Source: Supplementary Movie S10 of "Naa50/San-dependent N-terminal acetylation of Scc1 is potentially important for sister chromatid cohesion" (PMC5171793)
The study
The authors use genetics, biochemistry and live imaging in Drosophila to ask what the N-terminal acetyltransferase Naa50/San does in mitosis. Earlier work had linked it either to sister chromatid cohesion or to microtubules.

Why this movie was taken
It is the double-depletion condition in a set with control, san-only and deco-only RNAi. Deco is the Drosophila ortholog of the Eco1 acetyltransferase, a known cohesion factor. Drosophila S2 cells were filmed live 72 h after treatment with dsRNAs against both san and deco. They stably express GFP-Histone H2B (chromosomes, green) and mCherry-α-tubulin (microtubules, red). Three panels show the same field: apparently tubulin in grey (left), histone in grey (middle) and the merge (right); the panels carry no text labels, so this is inferred from the colours. Frames are maximum projections of 5 sections 0.8 µm apart, one every 30 s; the printed clock (h:min:s) runs from 00:00:00 to 02:21:30. No scale bar is visible in the frames seen. The authors added a white arrowhead to point at an object of interest.

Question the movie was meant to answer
How do the chromosomes and the spindle behave over time in a cell depleted of both San and Deco?

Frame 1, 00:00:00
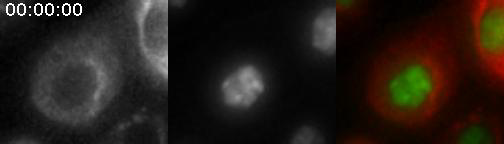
This S2 cell is about to enter mitosis, when cohesin rings must hold each pair of replicated sister chromatids together while spindle microtubules capture their kinetochores from opposite poles. Normally that linkage resists the pull, letting chromosomes align under tension; once all are attached, the checkpoint is satisfied, separase cuts cohesin and the sisters part. Deco, like Eco1 elsewhere, is expected to acetylate cohesin's Smc3 subunit during S phase and so stabilise the rings. San acetylates protein N-termini, and its loss could weaken either cohesion or microtubules. Removing both tests how the chromosomes and spindle fare together: sisters parting before anaphase would point to cohesion, a malformed spindle with sisters still paired to microtubules.

At the start the cell is probably in prophase. H2B-marked chromatin has gathered into coarse, bright clumps, more uneven than in the neighbouring nucleus, as expected of condensing chromosomes. Tubulin is still excluded from the nuclear region, so the envelope probably remains a barrier, and microtubules are denser along one side of the nucleus, perhaps near a centrosome, though no distinct aster or spindle has formed. Sister chromatids cannot be resolved in this projection, so the state of cohesion is still unknown.

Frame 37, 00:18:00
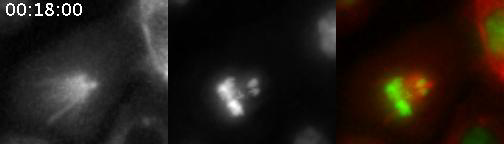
The cell has broken down its nuclear envelope and begun building a spindle, but its chromosomes are splitting into two unequal groups. H2B chromatin condenses further while tubulin stays excluded until about 9 min. By 12 min microtubules occupy the former nuclear space and converge on one bright pole, on the side where tubulin was already denser, supporting the earlier guess of a centrosome there. Microtubules then fan from this pole through the chromosomes, one thick bundle running past them, with no clear focused opposite pole. S2 cells often build spindles with uneven poles, so this alone does not show a microtubule defect.

By 18 min most chromatin forms a bar across the fan, roughly a metaphase plate, while a few small pieces sit close to the focused pole, with fainter ones between. These may be whole chromosomes attached to one pole and not yet congressed, or single sisters that lost cohesion early and were pulled poleward. Most of the chromatin remains in the bar, so this is not a normal anaphase.

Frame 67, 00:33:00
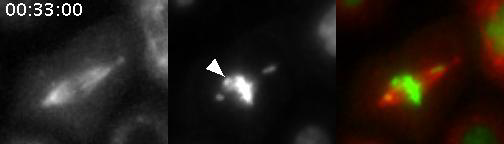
The cell has now completed a bipolar spindle, but its chromosomes are not holding steady at the plate. Microtubules that fanned from one pole gather at the far side of the chromatin from about 23 min, end there as a broad, two-pointed edge at 28 to 29 min, and draw together into a second pole by about 31 min. That is roughly 20 min after envelope breakdown, and the companion control cell also passes through a lopsided fan and takes about 20 min, so the early lopsidedness is not evidence of a spindle defect.

With the second pole forming, the polar H2B group comes apart and most of it moves back to the main mass between 23 and 28 min, which fits late congression. Yet the chromatin marked by the arrowhead, which separates from the group at about 25 min, does not stop there: it appears to pass along the plate and by 33 min lies on the new pole's side. Small pieces also sit near both poles. A single chromatid, with one kinetochore and no sister to oppose the pull, could switch poles this way, so early cohesion loss is probable. An intact pair being re-oriented by attachment error correction remains possible, since sisters are not resolved.

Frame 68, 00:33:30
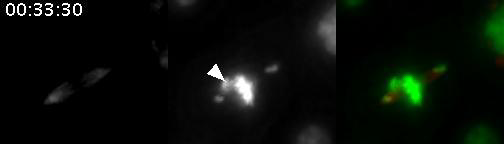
The cell is holding its bipolar spindle with chromosomes still scattered around an incomplete plate, and nothing suggests that microtubules have collapsed. Tubulin dims abruptly in the spindle, cytoplasm and neighbouring cells alike, so this is a change in exposure or display scaling; real depolymerisation would release tubulin into the cytoplasm. What survives the dimming is the densest polymer: two tapered half-spindles whose bundles end on either side of the main H2B mass, probably kinetochore fibres. The gap between them was already a dimmer zone at 33 min, so it is not a break in the spindle.

The chromosomes barely move in these 30 s. The arrowheaded chromatin stays beside the plate, toward the pole with more tubulin, and one small piece remains near each pole. Anaphase has not begun, since the main mass stays undivided. The polar pieces probably remain held by microtubules from their nearest pole, but this interval cannot tell single sisters from intact pairs.

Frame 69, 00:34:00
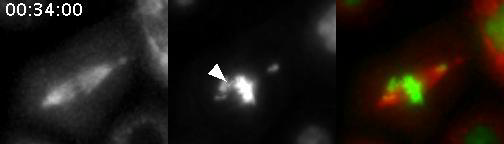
The cell still has an intact bipolar spindle and is still in a prometaphase-like state with scattered chromosomes. Tubulin signal returns at once in the spindle, cytoplasm and neighbouring cells, which confirms that the previous dimming came from exposure or display and not from microtubule loss. Both half-spindles are where they were, and microtubules now show faintly between them. A small tubulin spot sits just beyond the pole farther from the arrowheaded chromatin, where it has been since about 29 min. This is the tip of the first pole to form, so the spot is probably its centrosome, now slightly off the end of the spindle. S2 spindles can have this, so it is weak evidence for a San-related defect.

The main H2B mass remains undivided, so anaphase has not started. One small piece stays near that same pole, while the arrowheaded chromatin and its smaller neighbour lie close together on the other side. Their slight shifts are too small to call directed movement. The scatter therefore persists despite an organised spindle, which still fits weakened cohesion, though unresolved attachment errors in intact pairs could also explain it.

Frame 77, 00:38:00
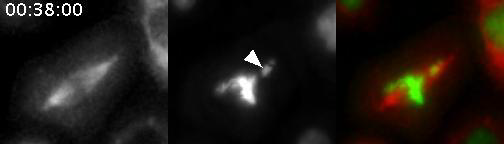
The arrowheaded chromatin appears to switch direction again, crossing the plate from one half-spindle into the other while the spindle stays bipolar. The mark approaches the edge of the main H2B mass by about 35:30, and nothing is marked at 36:00. At 36:30 a small piece emerges on the opposite side, and by 37:30 it has joined chromatin already waiting near that pole. The identity of this piece rests on the authors' arrowhead, and a different chromosome emerging is a real possibility: chromatin also stays throughout on the side it is said to have left, stretching from a knob into a strand still joined to the plate.

If the mark is right, repeated crossing strengthens the case for a single chromatid: without a sister pulling back there is no stable tension, so Aurora B probably keeps releasing its microtubules and letting the other pole capture it. An intact pair with unstable attachments is still not excluded.

The small spot beyond that pole now touches the spindle tip, further weakening it as evidence of a microtubule defect. The main mass remains undivided, so anaphase has not begun.

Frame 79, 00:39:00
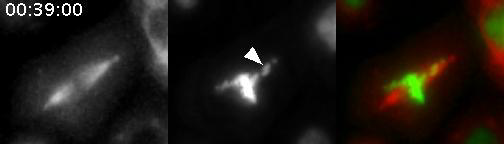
The cell remains stuck before anaphase, with chromosomes spread along both half-spindles of a stable bipolar spindle. The arrowheaded chromatin pauses after its crossing: it stretches briefly along the spindle axis, then becomes compact again in nearly the same place. Its outer neighbour edges slightly poleward, leaving a clearer gap between them. The neighbour holds only about a fifth as much H2B as the arrowheaded piece, so the two are unlikely to be a pair of sisters parting; the larger piece probably contains more than one chromatid, including chromatin that was waiting near this pole.

The main H2B mass stays undivided and extends a short projection toward these pieces, while the chromatin reaching toward the opposite pole thins into a straighter, beaded strand. These may be chromosome arms or single chromatids under uneven pull; the scatter on both sides fits weakened cohesion without proving it.

Tubulin brightens everywhere at 38:30 and then falls back, again exposure or scaling rather than polymer growth. The small spot at the spindle tip is distinct again and is probably a centrosome, so its earlier closeness to the tip should not be read as a lasting structural change.

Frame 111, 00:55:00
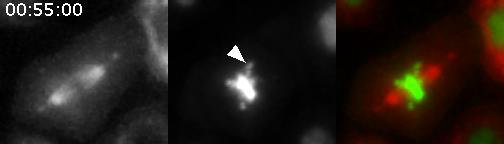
The arrowheaded chromatin comes apart and keeps shuttling between half-spindles, and the cell remains unable to enter anaphase. At about 40:00 the piece near the pole becomes two-lobed, and by 40:30 it has parted into two pieces with nearly equal H2B. The marked one moves back beside the plate by 41:30; the other stays poleward until about 46:00, then travels to the plate as a rod by 46:30. Equal halves with separate fates fit sisters parting, but also two chromatids that had met there about 4 min earlier. By 44:30 the mark has passed along the plate's edge to a projection already present on the opposite side, and by 52:30 it is back on its former side, so its path depends on the arrowhead. Another piece appears in the opposite half-spindle at 48:30, then moves plateward.

Repeated reversal by several pieces fits single chromatids that cannot sustain tension, so the checkpoint probably stays active about 45 min after envelope breakdown.

By 55:00 dense microtubules end bluntly short of small terminal tubulin spots, whose spacing barely changes. Centrosomes may be loosening from the spindle ends, as S2 centrosomes can, although dimmer tubulin exaggerates the gap. The spindle remains bipolar.

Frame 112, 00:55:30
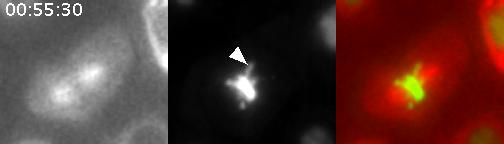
The cell is still held before anaphase, with its chromosomes almost unmoved. The main H2B mass is undivided, the side projection persists, and the small piece toward one pole stays separate. The arrowheaded chromatin still projects from the plate; it changes from a beaded outline to a thinner, straighter rod without its tip clearly advancing. It may be a chromosome arm or single chromatid lying at a new angle or under slight pull, but one 30 s step cannot show which, or add to the evidence for cohesion loss.

Tubulin signal rises throughout the field, including neighbouring cells, so this is again exposure or scaling and not polymer growth. The half-spindles also look blurrier, with their brightest parts nearer the chromatin. Real shortening is possible, but the steady chromosomes and the altered image make it uncertain. The terminal spots are lost in the raised background, so the suggested loosening of the centrosomes remains untested.

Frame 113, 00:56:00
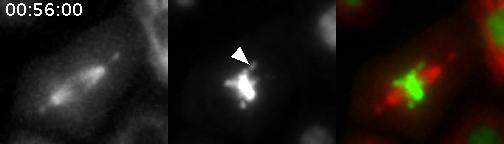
The cell is still held before anaphase, with the main H2B mass undivided, but the arrowheaded chromatin may be loosening from it. The rod that joined it to the plate has become a short stub plus a small, fainter patch at its former tip, beside one half-spindle. The patch has barely advanced, so this is not clear poleward travel. A thin arm linking the two may have turned out of view or become too dim to see, and compression around the arrowhead blurs the patch. If the separation persists, it would fit a single chromatid leaving the plate again. The other side projection and the separate small piece hardly move.

The spindle is intact: sharp bundles again fill both half-spindles at about their earlier length, so the shortening considered at 55:30 was an imaging effect. Terminal tubulin spots reappear beyond both blunt ends, one joined by a thin strand. They are probably centrosomes that are offset but still tethered, which S2 cells tolerate.

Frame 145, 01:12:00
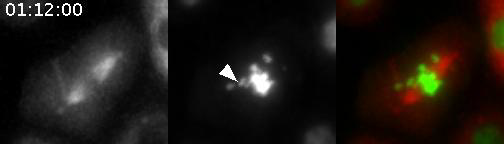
The arrowheaded chromatin changes half-spindles again, and the cell remains before anaphase about an hour after envelope breakdown. It never clearly frees itself from the plate at first: a faint link persists and is a plain strand by 01:00:30. Meanwhile a brighter piece leaves the plate beside it, within about a minute, at 57:00 to 57:30. This piece returns to touch the plate's projection at about 01:02:30, leaves again by 01:03:30 and moves poleward until about 01:06:30. The arrowheaded one draws back to the plate by 01:04:00, is marked along its edge, and by 01:12:00 emerges on the opposite flank. Its passage along the main H2B mass still rests on the arrowhead.

The former side projection breaks into small pieces that detach and rejoin, while the separate piece near the plate merges into it. Such independent exchange fits single chromatids lacking stable tension. The polar piece looks two-lobed from about 01:08:00, with its total H2B unchanged, so nothing has joined it; it could be a sister pair opening or turning, two chromatids or two arms.

The spindle stays bipolar. A thin microtubule bundle now runs from one pole past the stray side chromatin, perhaps an astral or kinetochore fibre engaging it.

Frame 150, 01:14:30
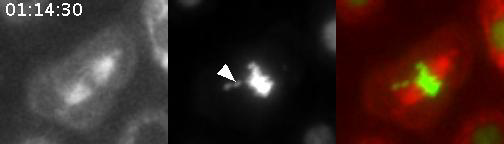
Two chromosome exchanges occur in opposite senses within about a minute, while the main H2B mass stays undivided and anaphase has not begun. The two-lobed piece near one pole shifts only slightly until 01:13:00, then moves quickly plateward, touching the plate's projection at 01:14:00 and merging with it by 01:14:30. Its lobes travel together, so it behaves as one unit, either an intact pair or one chromatid with two arms. Such congression probably reflects capture by the opposite pole or chromokinesin pushing on its arms.

Meanwhile the arrowheaded chromatin leaves the plate: it is drawn into a thin strand still linked to the main mass until 01:13:30, then the link is lost and it settles beside the outer stray piece. Stretching before release suggests a pull, though chromatid and arm tangles cannot be separated here.

The thin microtubule bundle fades by 01:14:00, before tubulin brightens everywhere from exposure or scaling, so it was transient or left focus; the chromatin outlasts it. The spindle remains bipolar.

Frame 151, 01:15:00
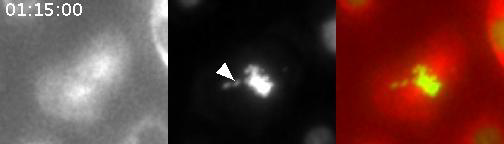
The cell remains before anaphase: the main H2B mass is undivided, and the arrowheaded chromatin stays beside its outer neighbour with a gap between it and the plate. This shows that its release at 01:14:30 lasted at least one more frame, but it does not advance poleward, so no fresh pull is evident.

The change is at the plate's edge. The projection that absorbed the two-lobed piece bends outward into a hook, and fainter chromatin appears on its other flank, while a small lobe bulges from the plate toward the arrowheaded piece. These are probably flexible chromosome arms, or chromatids still shifting after the merger; one 30 s step cannot separate them. A faint H2B speck beside the opposite half-spindle was already present and may be a small stray chromatid or fragment.

Tubulin brightens and blurs throughout the field while chromatin stays sharp, so the hazy half-spindles are not evidence of microtubule loss.

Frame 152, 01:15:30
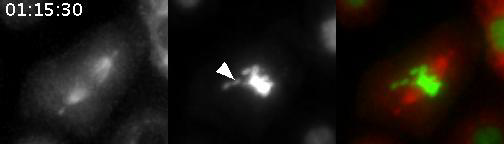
The cell stays before anaphase, but the arrowheaded chromatin may not be as free of the plate as it looked. A faint H2B strand now reaches from the plate's edge toward it, and the piece itself lengthens, forming an almost continuous chain out to its outer neighbour. The gap that appeared to confirm its release at 01:15:00 therefore cannot be taken as full detachment; a thin link may have been too dim to see. The strand could be a stretched arm, tangled chromatids or another chromatid emerging. Both outer pieces hold their positions, so no renewed poleward pull is evident.

The hooked projection separates into more distinct lobes, its tip joined to the plate only weakly, as expected of loosely held arms or chromatids. The faint speck beside the opposite half-spindle is no longer distinct, and its fate is unknown.

With the raised exposure or scaling gone, both half-spindles are sharp and tapered, with a thin strand reaching a terminal spot at one end, supporting tethered centrosomes on an intact bipolar spindle.

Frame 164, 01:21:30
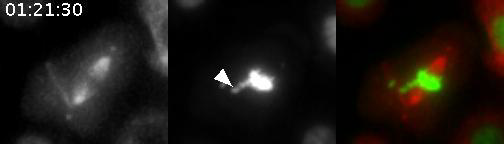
The cell remains before anaphase nearly 70 min after envelope breakdown, and the arrowheaded chromatin is parting from its outer neighbour. The outer piece hardly moves, while the arrowheaded one edges slowly toward the nearer pole. A gap from the plate is clear at 01:18:30, but from 01:19:30 a continuous H2B strand bridges it. This is either a stretched arm or a separate chromatid reaching out to it, so the gap again did not prove full detachment. The hooked projection shortens and merges into the main mass by about 01:19:30, leaving a more compact plate. Congression therefore still operates, even though individual pieces do not stay aligned.

The thin microtubule bundle is back from 01:16:30 and persists, so its earlier fading was not a lasting loss. It runs from near the terminal spot past the outer chromatin and well beyond it, which favours astral microtubules over a kinetochore fibre; lateral contact could be holding that piece off the spindle. The bipolar spindle stays intact.

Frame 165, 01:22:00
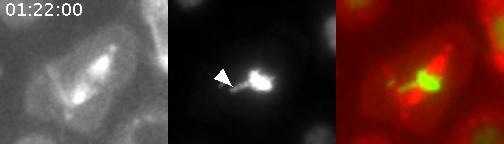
The cell remains before anaphase, and this 30 s step brings little real change: the main H2B mass is compact and undivided, and a continuous chromatin strand still joins it to the arrowheaded piece. The strand looks a little straighter and more even, with a less distinct knob at its end, but the tip does not clearly advance. It could be a chromosome arm or chromatid held out under slight pull, or simply one lying at a new angle. The persistent link makes free release of this piece less likely for now. The outer piece stays near its earlier position, looking fainter and more elongated, which may be a turn or a small focus change.

Tubulin brightens across the field, neighbouring cells included, so this is again exposure or scaling rather than polymer growth. Both half-spindles, their terminal spots and the side bundle keep their positions, so the bipolar spindle remains stable while chromosome alignment stays incomplete.

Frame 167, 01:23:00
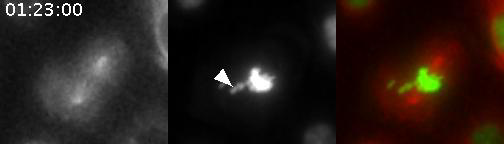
The cell remains before anaphase, and the arrowheaded chromatin stays tethered to an undivided main H2B mass. Its connecting strand is straight and nearly even at 01:22:30, then becomes lobed and dimmer close to the plate by 01:23:00, while its tip barely moves. A stretched arm with uneven compaction would look like this, as would two chromatids lying end to end, so the lobes do not show that sisters have separated. Earlier gaps in this region closed again, so the weak link is not yet a detachment. The outer piece also keeps its place, and neither piece shows a fresh poleward pull.

Tubulin dims and blurs in neighbouring cells as well as the spindle while chromatin stays sharp, so the hazy half-spindles probably reflect exposure and focus in that channel. The unmoved chromosomes also argue against spindle collapse, although the side bundle and terminal spots can no longer be judged.

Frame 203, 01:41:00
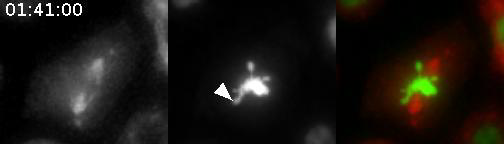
The cell remains before anaphase about 90 min after envelope breakdown, with chromatin now drawn out of an undivided H2B mass toward both poles. The arrowheaded chromatin again loses and regains its link: bridged at 01:29:00, clearly separate by 01:35:00, rejoined by 01:38:00. Its outer neighbour moves inward to join it, as does a small piece that appears at 01:31:30. By 01:41:00 they form a chain from the plate ending nearer the adjacent pole. Meanwhile a projection on the opposite side stretches from about 01:35:00 into a knob on a thin thread by 01:41:00, as if a kinetochore were pulled with an arm or tangle trailing. Such repeated excursions fit weakly held or single chromatids, though intact pairs remain possible.

The side microtubule bundle is strong to 01:35:00 and then comes and goes: faint at 01:37:00, plain again at 01:38:30 to 01:39:00, and not visible by 01:41:00. The outer piece began moving inward while the bundle was still strong, so it was probably not firmly holding that chromatin away. The two half-spindles are no longer in line, but the spindle stays bipolar.

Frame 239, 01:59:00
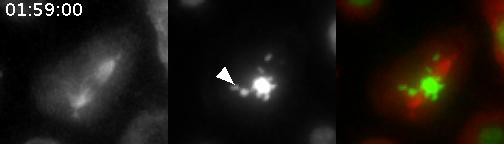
The cell remains before anaphase about 109 min after envelope breakdown, and its spindle briefly grows a third group of microtubules. From 01:41:30 the side bundle is back, reaching from the lower-numbered chromatin side of the plate up beside the knob on its thread. By 01:46:30 to 01:49:00 it has become a short tuft ending next to the knob, parallel to the nearby half-spindle, and by 01:51:00 the tuft has swung into that half-spindle and merged with its pole. It is probably a kinetochore fibre that one pole gathers in; microtubules can also form at kinetochores in Drosophila cells (PMC9323100). Bipolarity is then restored.

The knob loses its thread at 01:43:30, settles back on the plate by 01:48:30, then leaves again as the tuft merges. It moves to that pole and by 01:53:00 has parted into two pieces. The larger, with about three times the H2B of the smaller, returns to the plate by 01:55:30 while the smaller stays polar. Such unequal pieces are not simply two parted sisters, yet their opposite fates show weakly held chromatin.

The arrowheaded chromatin breaks from its chain, looks like a rod beside the plate at 01:53:00, then lies outside the spindle near its equator, beyond a second piece. Poleward pulling alone cannot explain this; weak attachment or ejection by microtubules pushing on arms is possible.

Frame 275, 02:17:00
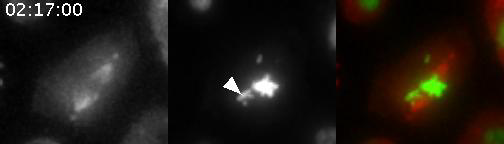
The cell is still before anaphase about 127 min after envelope breakdown, and chromatin that had strayed outside the spindle is being drawn back in. By 02:02:00 the arrowheaded chromatin and its neighbour form a strand reaching the undivided main H2B mass. The strand shortens by 02:11:00, then swings toward the nearer pole and by 02:17:00 lies against that half-spindle. Its position off the spindle was therefore temporary, and microtubules probably recaptured it.

A tiny chromatin piece makes a similar trip: from 02:06:00 it moves off the spindle toward the cell edge until about 02:08:30, a thin microtubule bundle shows beside it at 02:09:00 to 02:10:00, and it is back near the arrowheaded chromatin by 02:13:00. The bundle is probably touching or guiding it. A projection from the plate toward the nearer pole seems to release another small piece by 02:13:00. On the opposite side, one piece moves out toward the stationary polar piece until 02:08:00, then back, and has rejoined the plate by about 02:12:30. Such independent reversals still fit single chromatids without stable tension, though sisters are unresolved.

Both half-spindles persist and the terminal spots keep their places, so prolonged arrest has not collapsed the spindle. The unchanged state suggests that the checkpoint remains active.

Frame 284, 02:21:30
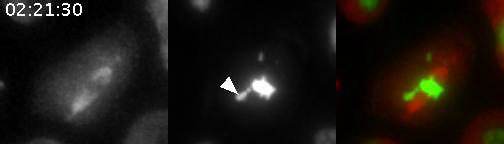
The cell reaches the end of the recording still before anaphase, about 130 min after envelope breakdown, with the arrowheaded chromatin relinked to an undivided H2B mass. A gap separates them until 02:19:00. The piece then lengthens toward the plate by 02:20:00, and from 02:20:30 a thin strand joins them while its thicker end stays toward the nearer pole, as if a kinetochore were held there with an arm or tangle trailing. The small piece beside it is no longer separate by 02:21:00, having merged or left focus. The stray chromatin near the opposite pole hardly moves.

Over the whole movie, a spindle that stays or returns to bipolar, with chromosomes that never stay aligned, points more to weakened cohesion than to failed spindle assembly, with the checkpoint probably blocking exit; the companion control cell enters anaphase about 40 min after envelope breakdown. In human cells, prolonged arrest after alignment can itself scatter chromatids (PMC3149067), but here the scatter begins within 10 min of breakdown, before any stable plate. The authors label the arrowheaded piece a single chromatid; sisters are not resolved here, and in fly embryos partly depleted of cohesin, chromosomes that are still paired also misalign on unstable attachments (PMC6168270).

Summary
Cohesin normally holds sister chromatids together so that kinetochores pulled from opposite poles develop tension. Full attachment then silences the checkpoint and separase cuts cohesin. This cell, depleted of San and Deco, enters mitosis with condensing chromatin (00:00). The nuclear envelope stops excluding tubulin at about 00:10, and microtubules first fan from one pole. A second pole focuses by about 00:31, some 20 min later, as in the companion control cell. Chromosomes already occupy the pole region at 00:18. Most H2B chromatin gathers into a central mass, but small pieces keep leaving and rejoining it. The arrowheaded chromatin appears to switch half-spindles repeatedly (about 00:33, 00:37, 00:44, 00:52, 01:12), parts from a piece of equal size at 00:40, is repeatedly relinked to the plate by strands, and lies off the spindle at 01:59 before returning by 02:17. A third tuft of microtubules stands beside the spindle at about 01:46 to 01:50 and then merges into one pole. The main mass never divides, and no anaphase or mitotic exit is seen by 02:21:30, about 130 min after envelope breakdown. The checkpoint probably remains active.

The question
Largely answered for behaviour, partly for cause. Chromosomes scatter and shuttle on a spindle that stays or returns to bipolar, while the cell stays arrested before anaphase (00:38, 01:12, 01:22, 02:21:30). The control cell enters anaphase about 40 min after envelope breakdown. The single-depletion cells at 72 h, both filmed from an assembled spindle, enter anaphase within 20 min, the deco cell with a chromatin bridge and the san cell with lagging chromatin. One cell per condition suggests, but cannot prove, that losing both is worse than losing either; a san-only cell at 96 h also scatters without anaphase for an hour. Scatter that precedes any stable plate favours weakened cohesion over failed spindle assembly. The authors call the arrowheaded piece a single chromatid, but sisters and kinetochores are unresolved here, and its path through the plate rests on their mark: chromatin sometimes remains on the side it is said to have left (00:36 to 00:38). Subtle microtubule or attachment defects remain possible.

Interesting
First, most chromatin stays in the central mass for two hours while only a few pieces wander. Cohesin loss may be partial: in fly embryos sisters part only when over 80% of cohesin is removed, and just short of that, paired chromosomes misalign on unstable attachments (PMC6168270). The pattern is clear, the cause uncertain. Labelled centromeres (CID) and chromosome spreads would count single and paired sisters.

Second, thin H2B strands repeatedly join stray pieces to the plate (01:22, 01:41, 02:21:30). They could be stretched arms, or sisters still linked by DNA tangles after cohesin loss. The strands are clear, their nature unknown. Faster, finer imaging with arm and centromere markers, and altered topoisomerase II activity, would test this.

Third, a side microtubule bundle comes and goes near stray chromatin (01:12, 01:22, 02:09), and at 01:42 to 01:51 it becomes a tuft beside a chromatin knob, joins the neighbouring pole, and the knob then moves to that pole. It may be a kinetochore fibre being gathered into the spindle, or an astral bundle touching the knob by chance. The sequence is clear, the link inferred. Imaging kinetochores and microtubule ends together in three dimensions would distinguish these.

